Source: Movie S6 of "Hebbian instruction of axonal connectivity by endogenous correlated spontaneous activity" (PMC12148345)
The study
The authors image spontaneous retinal waves, the firing of single retinal ganglion cell (RGC) axons and changes in axon branches in awake, head-fixed mouse pups before eye opening, and test how activity relates to axon shape.

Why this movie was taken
It examines an axon whose RGC lacks the β2 subunit of the nicotinic acetylcholine receptor. In this Ai162; β2fl/- pup (P8), sparse Cre removes β2 from only a few RGCs. In vivo two-photon calcium imaging, two panels of the same field. Left, green: GCaMP6s, activity of the single knockout axon. Right, magenta: jRGECO1a, expressed in most RGCs, reporting retinal waves in the bulk axon population. Brightness is ΔF/F, 0 to 0.3. The orange circle marks the central region of the axon arbor; the white overlay in the opening frame appears to be the traced arbor. R, C, L, M: rostral, caudal, lateral, medial. Recorded at 5.08 Hz, played at 5x; no scale bar or clock.

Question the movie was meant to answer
How does activity in the single β2-knockout axon relate in time and place to the retinal waves around it?

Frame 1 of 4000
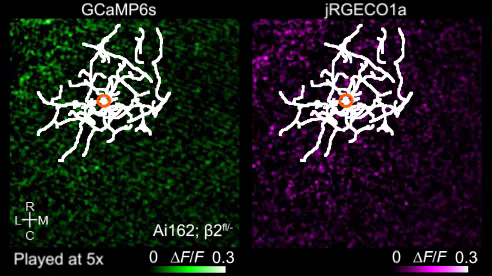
The arbor traced here belongs to one retinal ganglion cell (RGC), whose axon branches in the neonatal superior colliculus, densely around the circled core with longer branches radiating outward. Its surroundings are filled by the axon terminals of many other RGCs, reported in bulk by jRGECO1a. From other work, waves at this age arise mainly when starburst amacrine cells release acetylcholine, depolarising neighbouring RGCs through β2-containing nicotinic receptors. Because retinal neighbours project to neighbouring collicular sites, a wave crossing the retina reappears as a front of axonal calcium crossing this map.

The sparse knockout separates the cell from its network: most RGCs should keep β2 and carry waves, while this one lacks the main receptor for joining them. The test is whether its GCaMP6s rises when a wave reaches its arbor, stays silent, or fires at other times. Residual drive could come from gap junctions, glutamate or other receptors.

At this moment the system appears to be between waves. The bulk axons show only scattered, low ΔF/F without a coherent front, and no GCaMP6s signal outlines branches. Slightly stronger speckle rostrolaterally in both channels is probably noise. Because the tracing covers the arbor, this knockout axon's silence cannot yet be confirmed.

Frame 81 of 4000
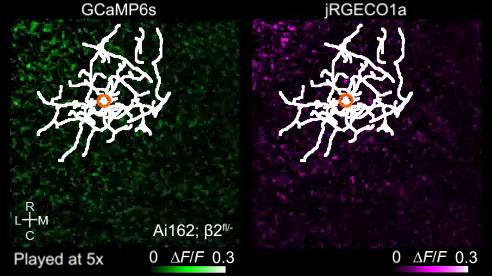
The retinal network stays quiet over this interval, about 16 s if each movie frame is one imaging frame. No coherent front of jRGECO1a signal enters or crosses the bulk RGC axons, and no GCaMP6s rise spreads along or beside the knockout arbor. In other recordings from mouse pups, waves are separated by silent gaps of tens of seconds, set largely by the slow afterhyperpolarisation of starburst amacrine cells after each burst, so a pause this long is expected.

The rostrolateral speckle persists in both channels, flickering in place without advancing, which supports the earlier reading of noise, probably from dim baseline fluorescence inflating ΔF/F there. A weak local response of a few axons cannot be fully excluded.

Quiet without a wave says nothing yet about losing β2, because a normal axon would probably be silent too. The tracing also still hides the knockout axon's branches.

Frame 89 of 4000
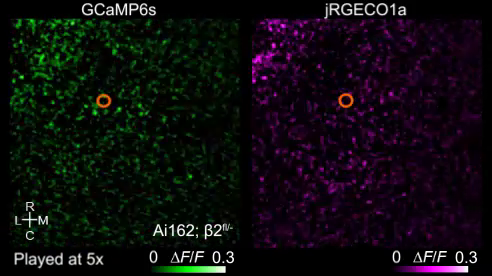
With the tracing gone, the knockout axon itself can be judged, and it is quiet: no GCaMP6s signal follows its branches or fills the circled core, only isolated flecks like those across the field. GCaMP6s is sensitive and decays over about a second or more, so a strong burst in this interval, roughly 1.6 s, should have left branch-shaped signal; single spikes could still be lost in the noise.

The bulk RGC axons also carry no clear wave across the arbor. Their jRGECO1a signal is somewhat stronger at the far rostrolateral edge, which could be the first axons of an approaching wave. However, that corner has flickered from the start and GCaMP6s is also raised nearby, so noise or slight movement of the pup's brain explains it equally well. A true wave should grow there and advance over neighbouring terminals. Until one reaches the arbor, this silence does not reveal an effect of losing β2.

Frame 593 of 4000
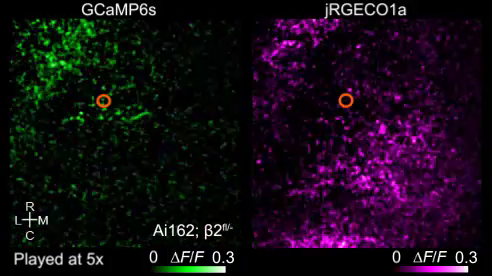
A retinal wave has now recruited the bulk RGC axons over much of the caudal map. Their jRGECO1a signal rose about 8 s ago in caudolateral terminals, spread along the map caudal to the core and is now strongest caudomedially, with a second band at the caudal edge. By the known map, the wave is travelling through nasal retina from dorsal toward ventral. About 50 s before this wave, terminals at the medial edge lit for several seconds and the signal drifted rostrally, probably a smaller, weaker wave; brain movement then brightened rostrolateral axons as well.

The knockout axon's response is unconvincing. GCaMP6s picks out a thin segment just caudomedial of its core and patchy pieces nearby, mostly along its traced branches. However, these began to appear before any axon of this wave was active, rising with the rostrolateral corner in both channels. They hardly change as the wave passes, and the core lies outside the active bulk axons. Movement of the pup's brain bringing a few branches into the image plane is therefore likelier than spikes, which should invade the whole arbor.

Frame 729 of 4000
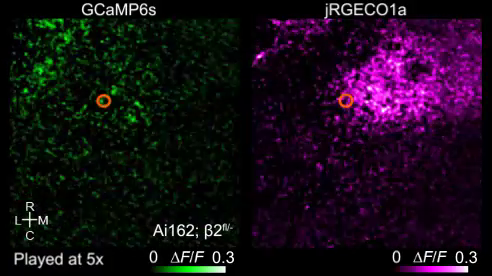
A new retinal wave now sweeps the bulk RGC axons. The earlier caudomedial wave faded within about 5 s, and after roughly 15 s of quiet jRGECO1a rose at the rostromedial edge. The front then advanced caudally and laterally to the arbor core, dimming behind. By the known map, it is travelling from ventrotemporal retina toward nasal and dorsal retina. It has so far spared most terminals used by the last wave, perhaps because those starburst cells are still refractory.

The knockout axon's segments beside the core outlasted the earlier wave by more than 10 s at slowly declining strength, then vanished abruptly just as the rostrolateral corner dimmed. Calcium clearance in an axon should be gradual, so this step supports a change of focus rather than firing outside waves. With dense wave activity now over the core's medial side, only weak patches reappear there, near the earlier ones and again as the corner brightens: perhaps a small or just-starting response, but close to noise.

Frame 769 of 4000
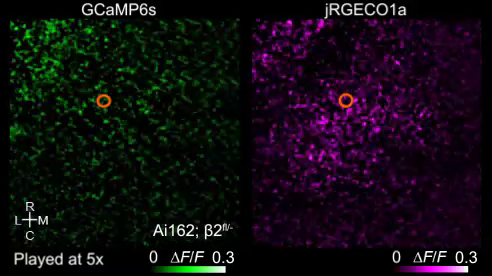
The wave now crosses the knockout axon's own territory, and the axon barely responds, if at all. Over roughly 8 s, the bulk RGC axons lit the arbor core, stayed strongly active at or just caudal to it for about 2.5 s, then carried the front caudolaterally. The jRGECO1a signal then dimmed without spreading much farther, so the wave stopped within the map, close to terminals the previous wave had used about 35 s earlier; starburst cells still refractory from that activity probably halted it, though this is a guess. Their slow afterhyperpolarisation lasts tens of seconds [PMC4256014].

GCaMP6s never outlined the branches or core during the passage. The weak patches suspected of being a starting response did not grow and faded into the noise while neighbouring axons were still active, so they were at most a very small response. The simplest reading is that without β2 the cell missed most of this wave's acetylcholine drive. However, single spikes could go undetected, normal RGCs may also skip some waves, and this axon has not yet shown an unmistakable burst, so one failure is not proof.

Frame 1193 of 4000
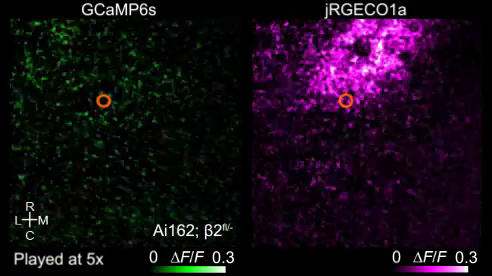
The retinal network has launched a second wave into the knockout axon's neighbourhood, far stronger than the last. After more than a minute with no clear wave, the bulk RGC axons lit at the rostral edge about 3 s ago and now fire densely across the rostral and rostromedial map. Their caudal border has already reached the arbor core, so the front is moving caudally, from temporal toward nasal retina by the known map. This ground overlaps the last wave's path about 80 to 90 s ago, so its starburst cells have evidently recovered; the long rest may also explain the strong recruitment.

The knockout axon shows no branch-shaped GCaMP6s despite this activity at its core. Because the core probably marks the map position of its cell body, drive may only now be arriving, so this is not yet a second failure. During the quiet, faint GCaMP6s patches appeared just caudal and caudomedial of the core, near the earlier ones, then faded. They were barely above noise, and the medial ones were strongest while the rostrolateral corner was bright, so small focus shifts explain them better than firing.

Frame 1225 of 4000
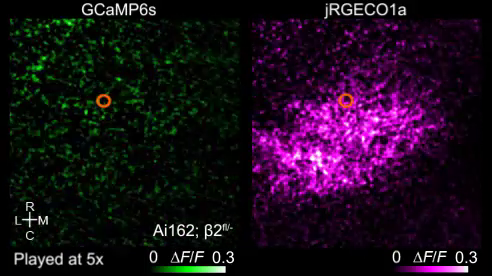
The retinal network has driven this wave straight through the knockout axon's territory, and the axon again gives little or no response. Over about 6 s the bulk RGC axons carried the front caudally and laterally, the nasal and dorsal direction in the retina by the known map. Their jRGECO1a signal reached the core within about 1 s, peaked there near 2 s, and now dims behind a band caudal to it, so drive to the core's map position has arrived and largely passed.

GCaMP6s never outlined the arbor. Small patches beside the core, mostly caudolateral, appeared at the local peak but were mostly gone a second later: perhaps a few spikes, but close to noise. A full burst should have lasted longer in GCaMP6s. This second weak or missed response, to a much stronger wave, makes a chance skip less likely and fits β2 carrying most of the wave drive to this cell, although no normal axon is shown for comparison.

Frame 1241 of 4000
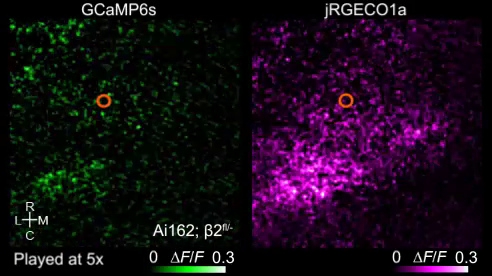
The wave has left the knockout axon's core without strongly recruiting it. Over about 3 s the bulk RGC axons around the core dimmed, while the active band shifted caudolaterally with a weaker remnant medially. Its leading edge is still moving caudally, though jRGECO1a weakens overall, so the wave is advancing while recruiting fewer axons.

A new GCaMP6s patch appeared well caudolateral of the core between about 1 and 2.5 s into this interval and persists now, within the band of active bulk axons. Simple bleed-through is unlikely, because jRGECO1a was at least as strong around there during the first caudal wave with hardly any such signal. The patch lies beyond the traced arbor, and the core and the branches near it stay dark. Spikes normally invade a whole arbor, so this patch probably belongs to another sparsely labelled RGC axon joining the wave. Calcium confined to an untraced distant branch of this axon, or brain movement, remains possible. If it is another axon, whether it lacks β2 is unknown, so it does not overturn the second weak or missed response.

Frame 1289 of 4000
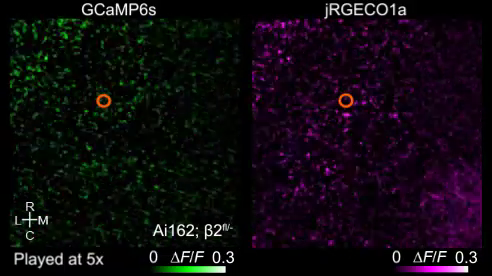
The wave has run its course, and the knockout axon stayed quiet to the end. Over about 5 s the bulk RGC axons carried the shrinking band onward to the caudolateral edge of the field, where jRGECO1a faded, so it may have died out there or continued out of view.

The separate caudolateral GCaMP6s patch shrank laterally and was gone in roughly the same 5 s. This timing supports real wave-driven firing, probably in another labelled axon, and shows that the GCaMP6s channel can report a wave response. The knockout arbor's core and nearby branches showed no delayed response.

In the last 3 s, jRGECO1a rose weakly and diffusely at the caudomedial edge, in terminals this wave spared. Rested ventronasal retina is probably starting a small new wave, although the smooth texture suggests that many of these axons lie out of focus.

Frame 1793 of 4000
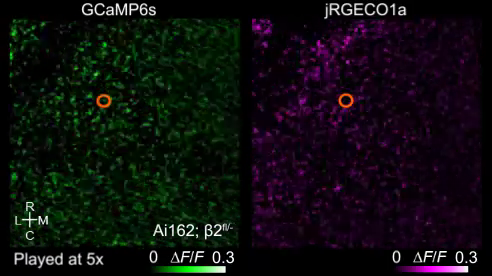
The retinal network carries no wave into the knockout axon's territory over this interval, roughly 100 s. The weak caudomedial rise spread to the caudal edge and was gone within about 4 s, so it was at most a small wave confined to terminals from ventronasal retina.

Twice, about 4 s and again about 65 s in, jRGECO1a rose strongly in bulk RGC axons rostral and lateral to the core, while GCaMP6s showed short branch-like pieces and patches beside it. Each episode had largely subsided within about 5 s. On its own this could look like the knockout axon firing with its lateral neighbours.

However, the rostrolateral corner darkened in both channels at those moments, no front moved through the brightened axons, and the same pattern returns weakly now, with GCaMP6s slightly raised over much of the field. Calcium in separate axons should not fall together this way, so the pup's brain probably moved, shifting axons in and out of focus. Such pieces are not enough to overturn the two weak or missed responses.

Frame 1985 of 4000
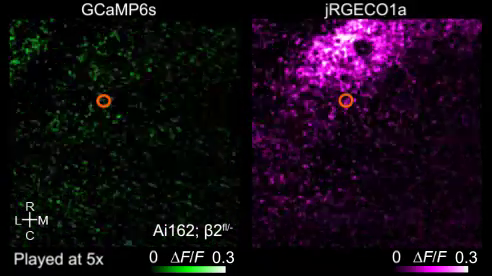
The retinal network has started another strong wave, which now reaches the border of the knockout axon's core. After roughly 30 s with only weak, unsteady jRGECO1a signal rostrolateral to the core, bulk RGC axons lit at the rostral edge. Within about 6 s they filled the rostral map down to just short of the core, so the front is advancing caudally, from temporal toward nasal retina by the known map. The round gap in the active axons is probably a blood vessel or unlabelled cell body.

The knockout axon shows no branch-shaped GCaMP6s. Strong drive may be only just arriving at its map position, so this is not yet a third failure. In the quiet, small patches just caudolateral of the core came and went, fading before the wave came. The signal near the core stayed slightly raised for many seconds while the rostrolateral corner was dark, rather than rising and decaying like a burst, so this part of the arbor probably sat closer to focus; firing outside waves is not shown. The field-wide GCaMP6s rise has subsided, which fits brain movement settling.

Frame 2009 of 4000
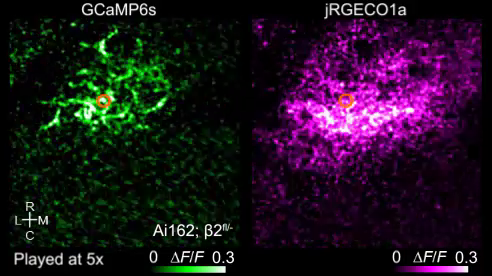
The knockout axon now fires strongly with the wave, its first clear whole-arbor response. In the bulk RGC axons the front reached the core within about 0.8 s, when GCaMP6s showed only small patches beside it. Less than 1.5 s later GCaMP6s outlined branches across the arbor, and it stays high about 3 s on, from sustained spiking, slow decay or both. The wave's strongest band has meanwhile moved just caudal of the core and broadened medially.

The rostral branches lay among active axons earlier yet stayed dark, then lit almost together with the rest. The cell therefore probably fired when the wave reached its cell body in the retina, and spikes invaded the whole arbor.

My earlier inference that losing β2 removes most wave drive was too strong: this cell can join a wave vigorously, though not every time. Glutamate, gap junctions or other nicotinic receptors could supply the drive, and leftover β2 cannot be excluded. The burst also shows what real firing looks like here: it dwarfs every earlier patch and fills the traced arbor, which makes those isolated patches less convincing as firing.

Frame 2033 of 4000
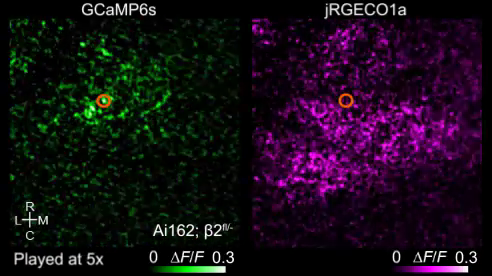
The knockout axon's burst ends as the wave leaves its territory, so this response was locked to the wave in place and time. Over about 5 s, the strongest jRGECO1a band in the bulk RGC axons moved from just caudal of the core to well caudal and caudolateral. Its leading edge gained little after roughly 2.5 s, and the band dimmed and broke up, so the main front is probably dying within the map.

GCaMP6s still outlined the arbor about 1.5 s in, weakened by 2.5 s, and is now reduced to faint branches and brighter patches at and just caudolateral of the core. The decline is gradual and shared by rostral, core and caudal branches, falling to about half roughly 5 s after the peak, which suggests spiking has mostly stopped and calcium is being cleared. The patches persist probably because they started brightest, perhaps from clustered boutons, though a few late spikes are possible.

This slow, arbor-wide fading differs from the earlier segments beside the core, which vanished in one step, and so supports reading those as focus shifts.

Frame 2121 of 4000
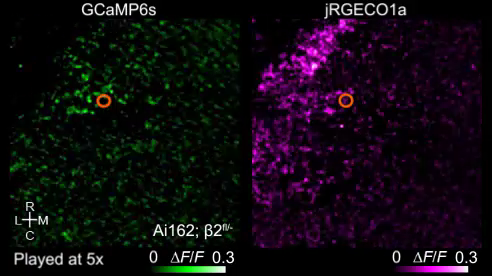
The retinal network's activity moves on to caudomedial terminals while the knockout axon recovers. Over about 10 s, bulk RGC axons lit at the medial edge and then across the caudomedial map, before jRGECO1a retreated to the caudal edge, crept laterally along it and faded. This activity followed directly from the medial end of the last band, so my note that the front was dying within the map was probably too simple: part of it may have continued through rested ventronasal retina, or a new wave began there.

About 3 s in, GCaMP6s sharpened on branches rostral and medial of the knockout axon's core, then largely disappeared within another 3 s. A few late spikes are possible, but so is refocusing of still-bright branches. No arbor response accompanied the caudomedial activity, as expected for terminals away from its core.

In the last 3 s, jRGECO1a rose rostrolaterally with weak GCaMP6s patches beside the core, while the corner darkened in both channels. This probably reflects brain movement, and its recurrence weakens the earlier episodes of the same kind.

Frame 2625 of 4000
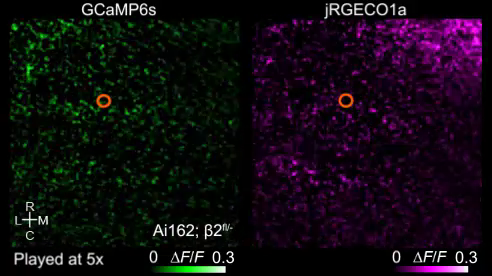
The retinal network starts a new wave after a long rest. For most of this roughly 100 s interval the bulk RGC axons showed no coherent front. About 3 s ago, jRGECO1a rose at the rostromedial edge and has since grown there toward the medial edge, in terminals from ventrotemporal retina by the known map. These axons last carried a clear wave about two minutes ago, so their starburst cells have probably recovered. The activity remains well away from the knockout axon's core.

The knockout axon shows no branch-shaped GCaMP6s. Its burst residue has cleared, and with no drive at its map position this silence is uninformative; the test comes if the wave spreads caudolaterally.

The earlier rostrolateral jRGECO1a rise was gone within about 16 s without a front. That corner later brightened in both channels together, which still fits brain movement or dim baseline better than a wave. Weak caudolateral jRGECO1a patches now are close to noise.

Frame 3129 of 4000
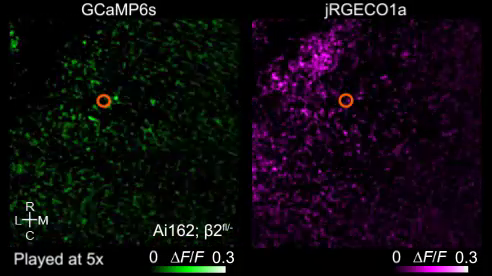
The wave that was starting rostromedially has travelled around the knockout axon rather than through it. Over about 20 s the bulk RGC axons carried jRGECO1a caudally along the medial edge, dimming for a moment level with the core, then across the caudomedial map and laterally along the caudal map to the caudolateral side, where it faded. By the known map this follows ventral retina from temporal to nasal, then runs dorsally. The axons around the core never rose, so the absence of any arbor-wide GCaMP6s is expected here and is not another failure to respond.

No convincing wave follows, apart from a faint rise at the rostromedial edge about 39 s in that did not spread. About 23 s and 50 s in, and again now, jRGECO1a rose rostrolaterally in the same place while the adjacent corner darkened in both channels, so brain movement is the likelier cause. Between these, while the corner was bright, the segment caudomedial of the knockout core came back for over 15 s without a wave, again pointing to focus. Thin GCaMP6s segments now appear caudal and caudomedial of the core, with a patch on its medial side, and are probably also branches shifting into focus.

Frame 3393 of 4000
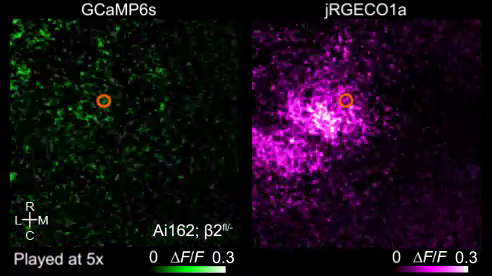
A strong retinal wave now occupies the knockout axon's territory, without a clear response from the axon. About 5 s ago the bulk RGC axons lit rostrolateral of the core; jRGECO1a then strengthened there and advanced caudally and medially, and it is now strongest just caudolateral of the core and at its border. By the known map the wave comes from dorsotemporal retina, a different side from the earlier ones. Although the rostrolateral corner darkened briefly during its approach, this rise is far stronger than the earlier ones there and moves through the map, so it is a wave rather than brain movement. A separate weak band lit the caudolateral edge about 11 s ago, slid medially along the caudal edge and faded, probably a small wave of its own.

GCaMP6s shows only weak patches around the core, none branch-shaped. Drive may have only just arrived, so this is not yet another failure.

About 17 s into the interval, GCaMP6s patches gathered beside the core together with a small local jRGECO1a rise, then faded within 9 s. The knockout axon may have fired a little with its immediate neighbours, but the rostrolateral corner darkened again, as in suspected brain movement.

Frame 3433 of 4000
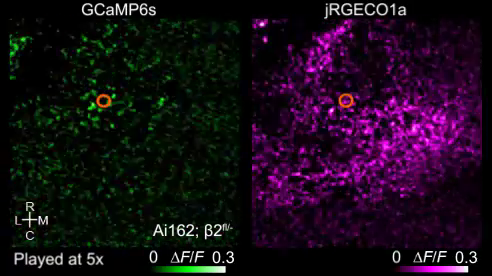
The retinal wave sweeps past the knockout axon's core, and the axon gives at most a small response. Over about 8 s the strongest activity in the bulk RGC axons shifted from caudolateral of the core to caudal and then medial, trailing a caudolateral arm before jRGECO1a dimmed. Axons around the core stayed strongly active for about 5 s. Having entered rostrolaterally, the wave has thus turned medially, from dorsal toward ventral retina by the known map, and approached this cell from a different direction than the earlier ones.

About 2 s in, with strong activity just caudal of the core, GCaMP6s showed a thin branch-like segment caudomedial of it. The rostrolateral corner brightened sharply in both channels at that moment, and this is the same segment that has appeared with a bright corner before, so a focus shift is the likelier cause than spikes. Later patches beside and medial of the core, at about 5 and 8 s, also come with movement. None resembles the earlier arbor-wide burst. The tissue was moving through focus during the passage, so a small response could be hidden, but a burst of the earlier size should still have shown many branches. The variable responses fit unreliable wave drive without β2, though not proof.

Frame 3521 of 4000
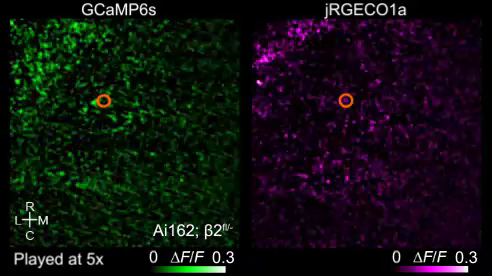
The wave has ended, and the retinal network returns to quiet with no new front. The active band in the bulk RGC axons kept moving medially and had shrunk to the medial edge about 3 s on, then was gone by about 6 s, so the wave either died there or continued out of view. This supports the medial course read earlier. The knockout axon showed no delayed arbor-wide response, so its response to this wave was small at most.

About 14 s in, GCaMP6s patches formed a short, branch-like band just caudal and caudomedial of the core, with only weak, scattered jRGECO1a nearby, and had weakened 3 s later. That could be a few spikes outside any wave. However, the rostrolateral corner brightened in both channels and GCaMP6s was slightly raised over much of the field, so the pup's brain probably moved and brought branches into focus. The band lies where a segment has repeatedly appeared with a bright corner, wave or no wave, which makes firing the less likely reading.

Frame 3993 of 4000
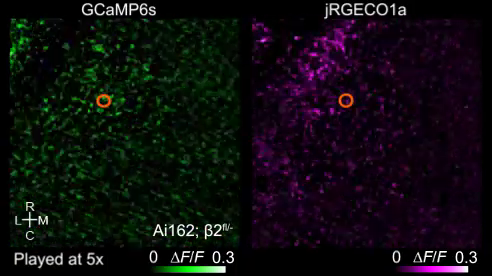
The retinal network stays quiet to the end of the recording: no coherent front appears in the bulk RGC axons over about 93 s. The knockout axon shows no arbor-wide GCaMP6s response, which says little without wave drive.

The jRGECO1a rise now rostrolateral of the core resembles one seen about 31 to 36 s in. Both times the rostrolateral corner darkened in both channels, and it was bright again in between, when GCaMP6s favoured the segment caudomedial of the core. This alternation fits the pup's brain shifting between positions better than repeated waves, so the faint GCaMP6s patches beside the core remain weak evidence of firing.

Overall, this cell fired strongly with one wave, locked to its arrival at the core, but responded little or not at all to three others crossing there. Losing β2 probably makes wave drive unreliable rather than abolishing it. One axon cannot prove this, and firing outside waves remains unproven.

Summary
Neighbouring RGCs, probably driven by acetylcholine from starburst cells, fire together in waves, and their topographic axons replay each wave as a calcium front across the colliculus. Over about 13 minutes (assuming one movie frame per imaging frame), the bulk RGC axons alternated between waves and quiet gaps, often a minute or longer.

Four waves crossed the arbor core. Those reaching it at about 143, 236 and 391 s travelled broadly caudally, the first two also laterally; the one at about 667 s entered rostrolaterally, then passed caudally and medially. Others missed it: a caudolateral-to-caudomedial wave at about 109–121 s, and one at about 514–536 s that ran along the medial edge and then laterally across the caudal map. Small events at the medial and caudal edges also stayed clear of the core.

The knockout axon responded strongly only to the third of the four: GCaMP6s filled the arbor by about 393 s, peaked near 394 s and fell to half about 5 s later. The first and fourth gave no detectable arbor-wide response, and the second at most a brief signal about a tenth as large. Weak GCaMP6s patches at other times mostly followed brain movement, appearing and vanishing as the rostrolateral corner brightened or darkened.

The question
Partly answered. The β2-knockout axon can fire in register with a wave: in frames 1985–2033 its arbor lit within about 2 s of the bulk front reaching the core and faded as the wave moved on. But waves crossing the same place gave little or no response in frames 729–769, 1193–1289 and 3393–3433, so local wave activity did not reliably recruit this cell. In the paper's companion movie of an RGC axon not described as knockout (Movie S2, P8), all three strong waves at the core evoked arbor-wide GCaMP6s, and a weaker wave evoked a smaller response; another weak wave, mainly rostral to that core, did not. The contrast fits weakened wave drive without β2. Firing outside waves is not established: nothing between waves exceeded about an eighth of the burst, and the segments seen in frames 547–680 and 3508 behave like focus shifts. Focus also differed between waves, so small responses may be hidden. One axon per condition, few waves and unverified β2 loss prevent a firm conclusion.

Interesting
1. The axon's response varied from nearly absent to arbor-wide, although bulk activity at the core was equally strong in the waves at 236 s (little response) and 391 s (full response). Remaining inputs, such as glutamate, gap junctions or other nicotinic receptors, may reach threshold only sometimes. Confidence: moderate in the variability, low in the cause. Test: block each input while imaging many knockout and normal RGCs.

2. Rostral branches stayed dark among active neighbours, then lit with the rest once the wave reached the core (frames 1985–2009). Spikes from the cell body probably set the timing, so distant branches may be out of step with local axons, which could affect their stability. Confidence: moderate, from one event. Test: measure each branch's local synchrony, then follow its growth or loss.

3. The wave in frames 729–769 stopped within the map near terminals active about 35 s earlier, while caudomedial activity followed in less recently used ground (2033–2121). Starburst refractoriness, which lasts tens of seconds and is thought to set wave boundaries [PMC4256014], may explain this. Confidence: low to moderate. Test: map waves against local time since activity, and image starburst cells directly.

